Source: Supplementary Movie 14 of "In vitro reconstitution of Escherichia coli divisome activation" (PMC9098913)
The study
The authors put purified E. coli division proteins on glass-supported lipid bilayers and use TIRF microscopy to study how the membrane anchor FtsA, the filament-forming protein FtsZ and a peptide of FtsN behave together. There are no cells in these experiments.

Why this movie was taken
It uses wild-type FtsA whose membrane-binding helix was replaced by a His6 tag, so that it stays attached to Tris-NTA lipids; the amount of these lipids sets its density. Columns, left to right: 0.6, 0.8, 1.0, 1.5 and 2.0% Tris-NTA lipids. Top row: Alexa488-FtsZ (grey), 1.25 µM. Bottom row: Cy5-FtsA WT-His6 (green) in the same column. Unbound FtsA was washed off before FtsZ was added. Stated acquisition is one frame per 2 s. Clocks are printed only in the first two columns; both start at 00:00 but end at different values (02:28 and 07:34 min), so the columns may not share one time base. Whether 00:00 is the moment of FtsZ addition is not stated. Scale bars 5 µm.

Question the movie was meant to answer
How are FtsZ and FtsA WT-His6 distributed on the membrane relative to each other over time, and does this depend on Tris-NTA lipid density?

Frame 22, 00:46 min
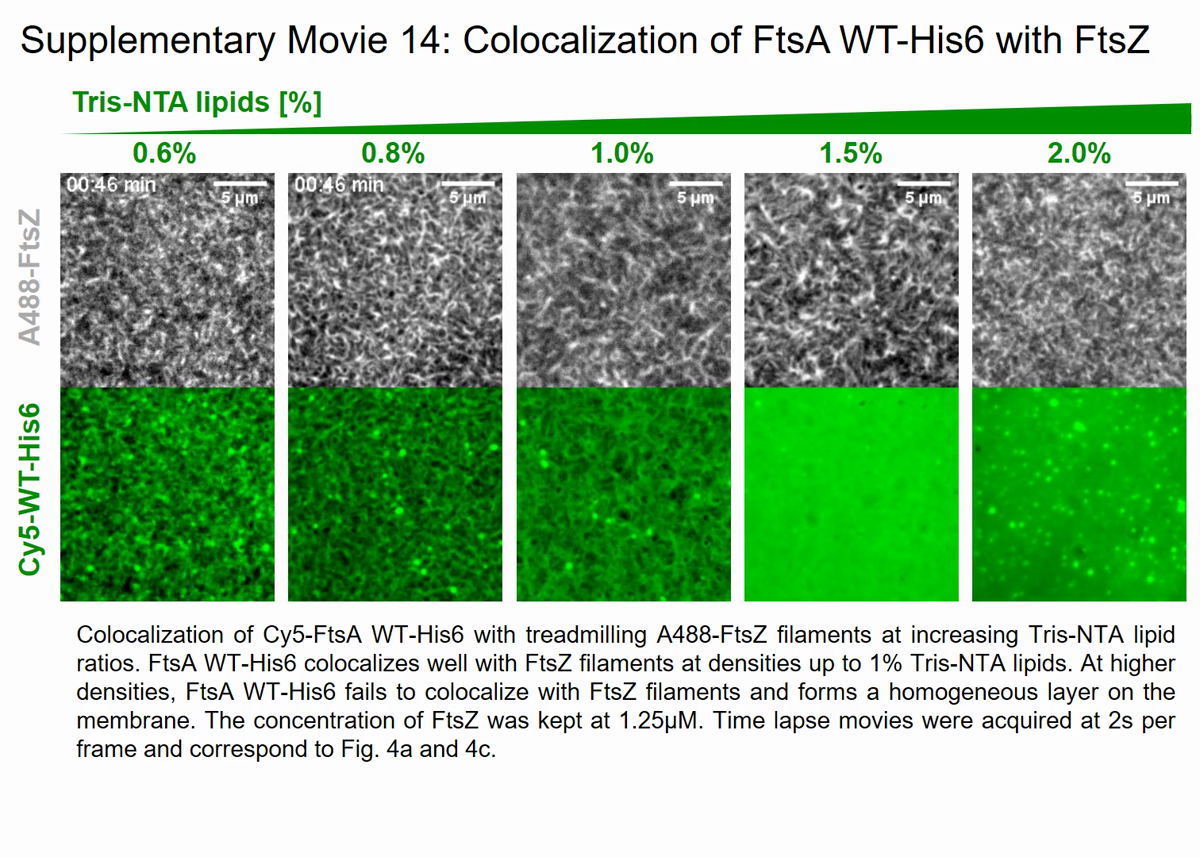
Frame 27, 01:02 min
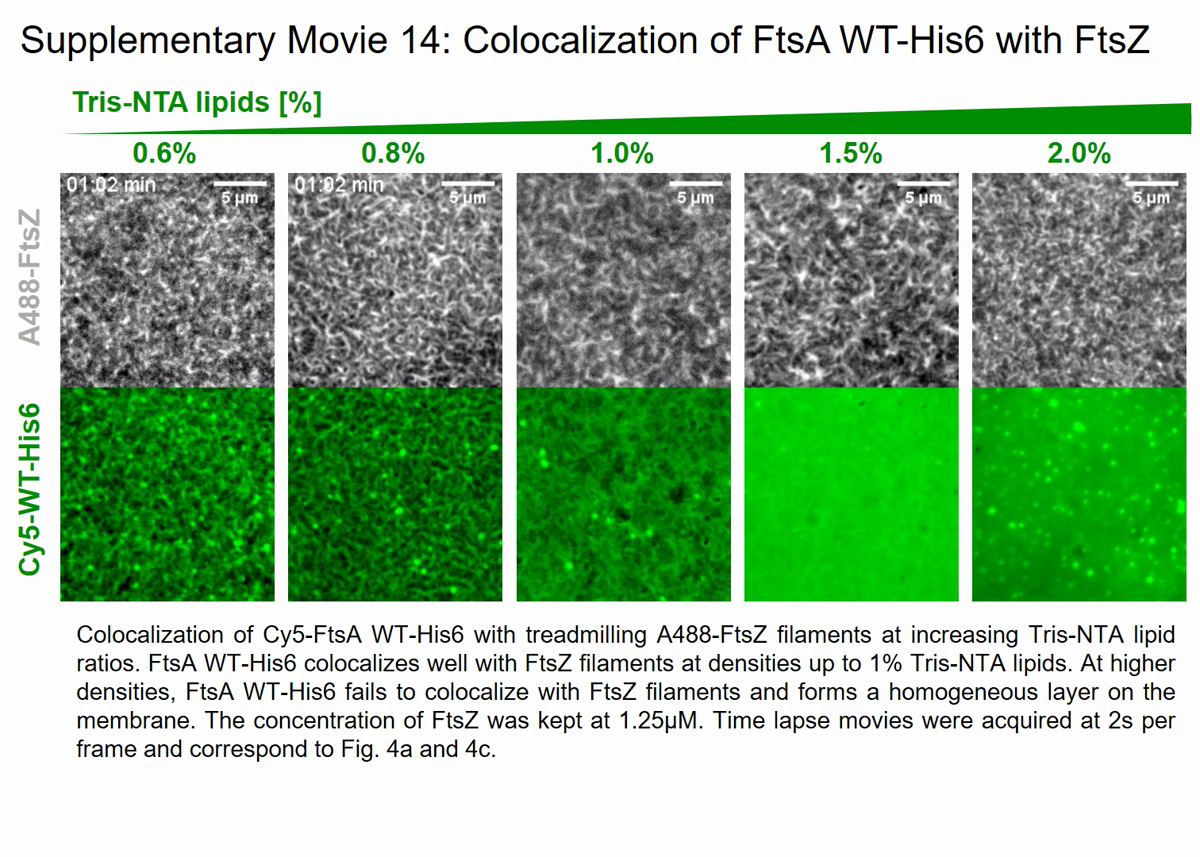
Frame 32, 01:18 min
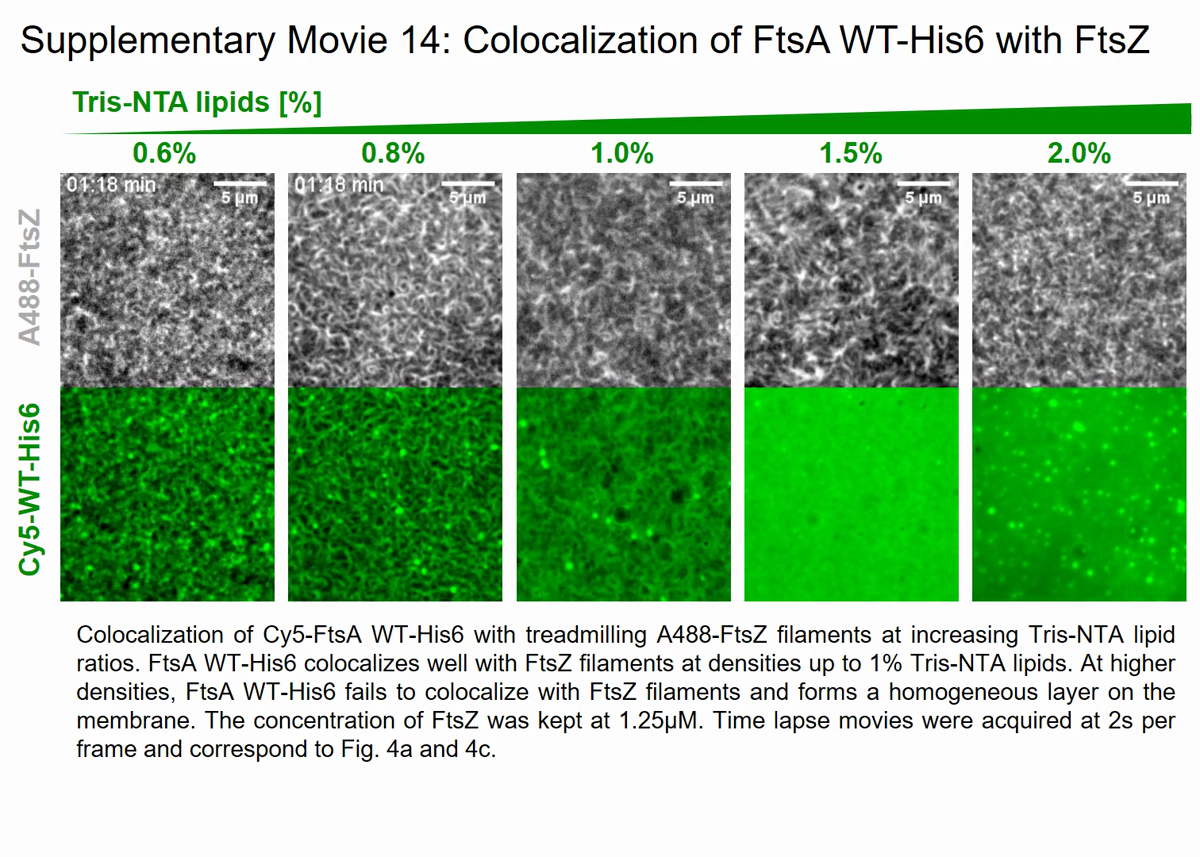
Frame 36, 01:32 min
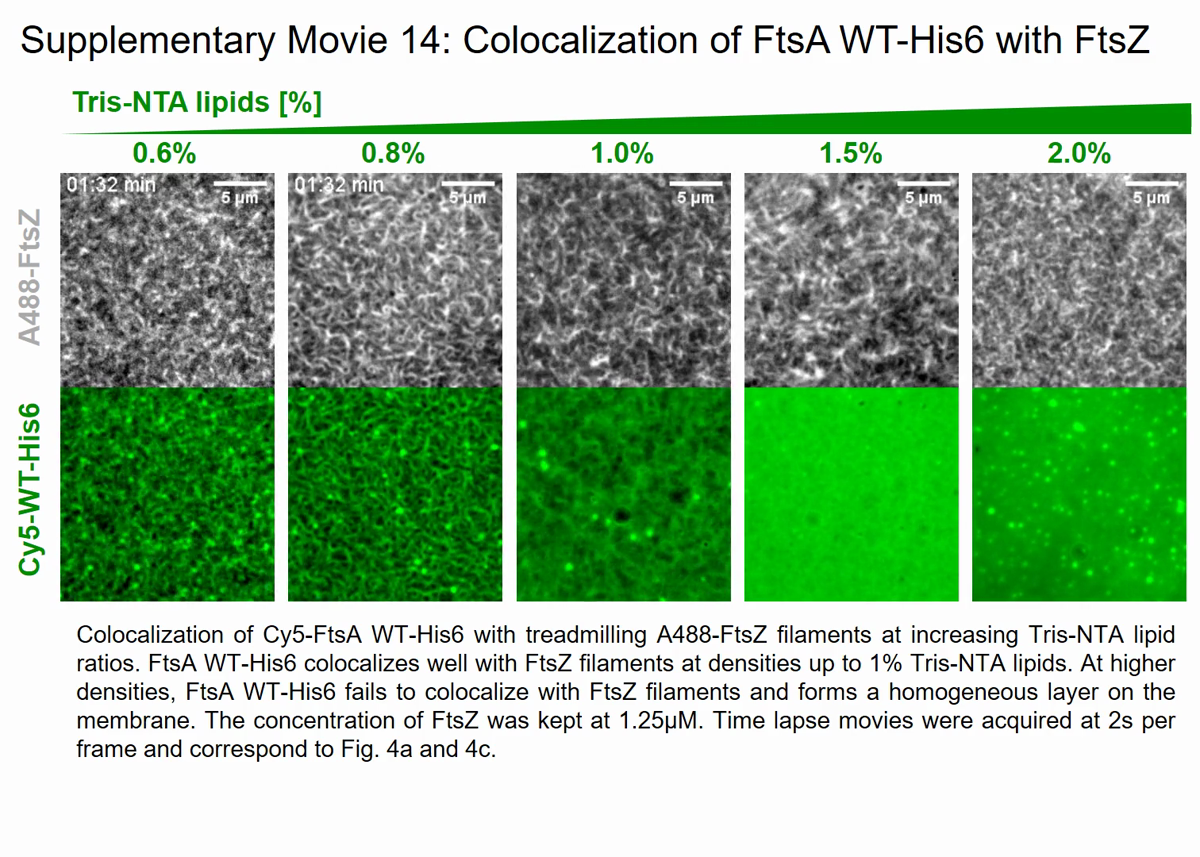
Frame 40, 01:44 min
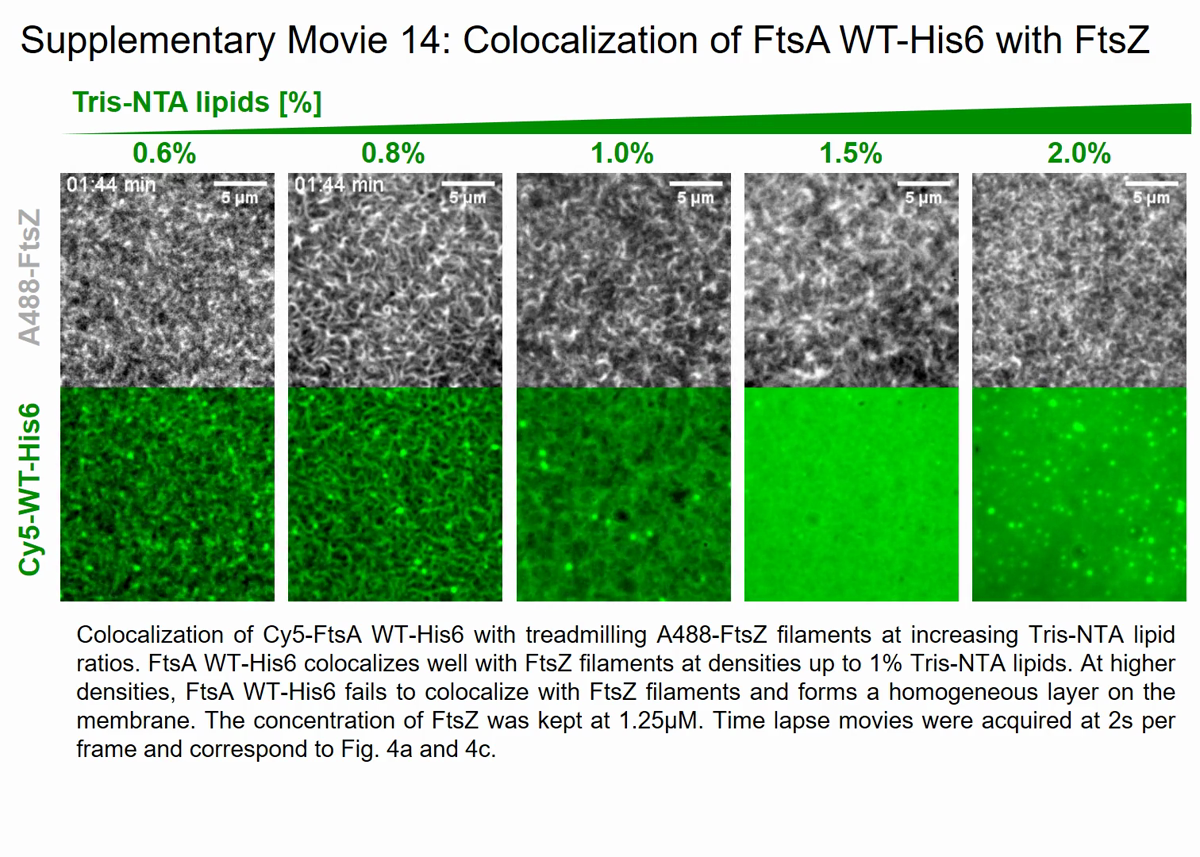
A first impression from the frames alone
FtsZ architecture at 0.8% outlives its likely subunit lifetime, and FtsA may act as a retained template. Frames: after about 00:46 most FtsZ strands keep their places over 10-40 s intervals, and some structures last minutes, while FtsA forms a matching thread-like network. At 0.6%, on the same printed clock, FtsZ and FtsA match about as well but the pattern is redrawn within about 20 s. Established: in similar reconstitutions FtsZ subunits exchange in seconds. Inference: co-localization alone does not stabilise the web. Tethered FtsA that stays on a track after its filament shrinks could guide the next filament onto the same path, giving a membrane-bound memory that appears between 0.6 and 0.8% anchor lipid. Bundling, or slower FtsZ turnover in this particular preparation, could also explain it.

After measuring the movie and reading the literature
A steady FtsZ web, but no FtsA template
In two of five test membranes, one field each, the web of bacterial division filaments keeps its shape for about a minute or more, but in one of the two the anchor protein is almost even, and no sign was found that the anchor guides the filaments.

First, what was not tested. FtsZ turnover at 0.8% was not measured, no replicate bilayers were available, and the decisive GTP test cannot be done on a movie. The cause of the slow web is open.

The first reader saw correctly. FtsZ holds its layout in 2 of 5 columns (0.8 and 1.5%), one field each. At 0.8% autocorrelation is 0.89 at 10 s, 0.76 at 29 s and 0.62 at 61 s, against 0.53, 0.26 and 0.17 at 0.6% in the same frames, with equal FtsZ-FtsA overlap (0.63, 0.64). Half-times are about 127 s and 17 s. Noise or frame averaging does not explain it. The web is slow, not fixed: frame 58 correlates only 0.19 with frame 146. The 0.6% panel is a still after frame 53.

The template reading is not supported. Persistence does not follow density: 0.17, 0.62, 0.04, 0.65, 0.07 at 61 s. At 1.5% FtsZ is as persistent as at 0.8% although FtsA barely matches it (0.22), with the caution that FtsA is displayed very bright there. FtsA trails FtsZ rather than leading it, though sequential imaging could add a few seconds. Given FtsZ history, FtsA adds nothing to the forecast of FtsZ, even where FtsZ is absent; at 0.8% FtsZ does improve the forecast of FtsA. An injected template of strength 0.2 is detected; 0.05 is not. FtsA outlasts FtsZ also in the fast 0.6% column and with native FtsA.

One count speaks for the reader. In both His6 movies 0.8% is slower than 0.6%, and 0.8 and 1.5% are the two slowest densities. Both movies then fall back at 1.0 and 2.0%. A density effect or shared bilayer batches could produce this.

The broad phenomenon is known. With ZapA, FtsZ networks become about fourfold more persistent with unchanged 6-7 s subunit lifetime; FtsZ rings on FtsA last 5-6 min with 7 s subunits. The source paper plots FtsZ persistence for native FtsA and FtsN, not for His6-FtsA. What is left as new is a set of single-field values.

A caution for users: the 1.0% FtsZ and FtsA panels correspond at no tested offset, despite the plotted PCC near 0.6.

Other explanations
1. Retained FtsA guides the next filament (first reader), about 8%. For: at 80 s FtsA keeps 0.70 against 0.52 for FtsZ at 0.8%; the 0.6 to 0.8% rise is in 2 of 2 His6 movies. Against: FtsA also outlasts FtsZ at fast 0.6% (0.45 vs 0.17, fixed spots contribute) and with native WT in Movie 1. Given FtsZ history, FtsA adds nothing to the forecast of FtsZ at 10-40 s at 0.8% (R2 unchanged at 0.821, 0.724, 0.665, 0.605; FtsZ-empty pixels, partial r 0.001-0.020), while FtsZ improves the forecast of FtsA (0.763 to 0.772 at 40 s). At 0.6% the partial r is slightly negative (-0.03 to -0.05). Sensitivity: an injected template of strength 0.2 moves the coefficient from 0.001 to 0.053, outside the quadrant spread (-0.027 to 0.020); 0.1 gives 0.025, barely outside; 0.05 would be missed.
2. Slower FtsZ turnover in this bilayer, about 20%. Not testable here: no usable treadmilling peak at 0.8%, and the residual-fluctuation decay is partly imposed by detrending.
3. Time base or noise, about 7%. Noise controls do not reproduce it; 0.6% and 0.8% print the same clock until 02:28, but equal true intervals cannot be proved.

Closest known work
Nearest: PMC6917738 (passages opened). FtsZ/FtsA on bilayers with ZapA. Same: network about fourfold more persistent with FtsZ lifetime (6-7 s) and velocity unchanged. Differs: crosslinker, not a tethered anchor.
PMC10709145 (passages opened): rings last 5-6 min while FtsZ monomers live about 7 s; organization depends on filament density. Differs: native FtsA, FtsZ varied.
PMC6016244 (passages opened): His-tagged ZipA on NTA lipids, dynamic at low and apparently static at high (10%) density. Differs: ZipA, EM and far higher density.
PMC9098913 (source, opened): persistence for native FtsA and FtsN.
Left as new: only persistence values for tethered FtsA-His6, from one field per density. PMC5979038 and PMC11473364 were listed by search, not opened. No FtsA track-memory paper appeared.

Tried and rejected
Shot noise, blur and frame averaging as cause (rejected). Treadmilling speed by difference-image correlation: about 55 nm/s at 0.6, 1.0 and 2.0%, no usable peak at 0.8 or 1.5%, so equal speed is not claimed. Channel registration works at 0.6 and 0.8%, fails at 1.0%. Half-time at 1.5% in a check includes frozen frames and is not used; a check is. Zero-lag channel correlations in a check were unregistered and are not used. Movie 16 panel detection failed.

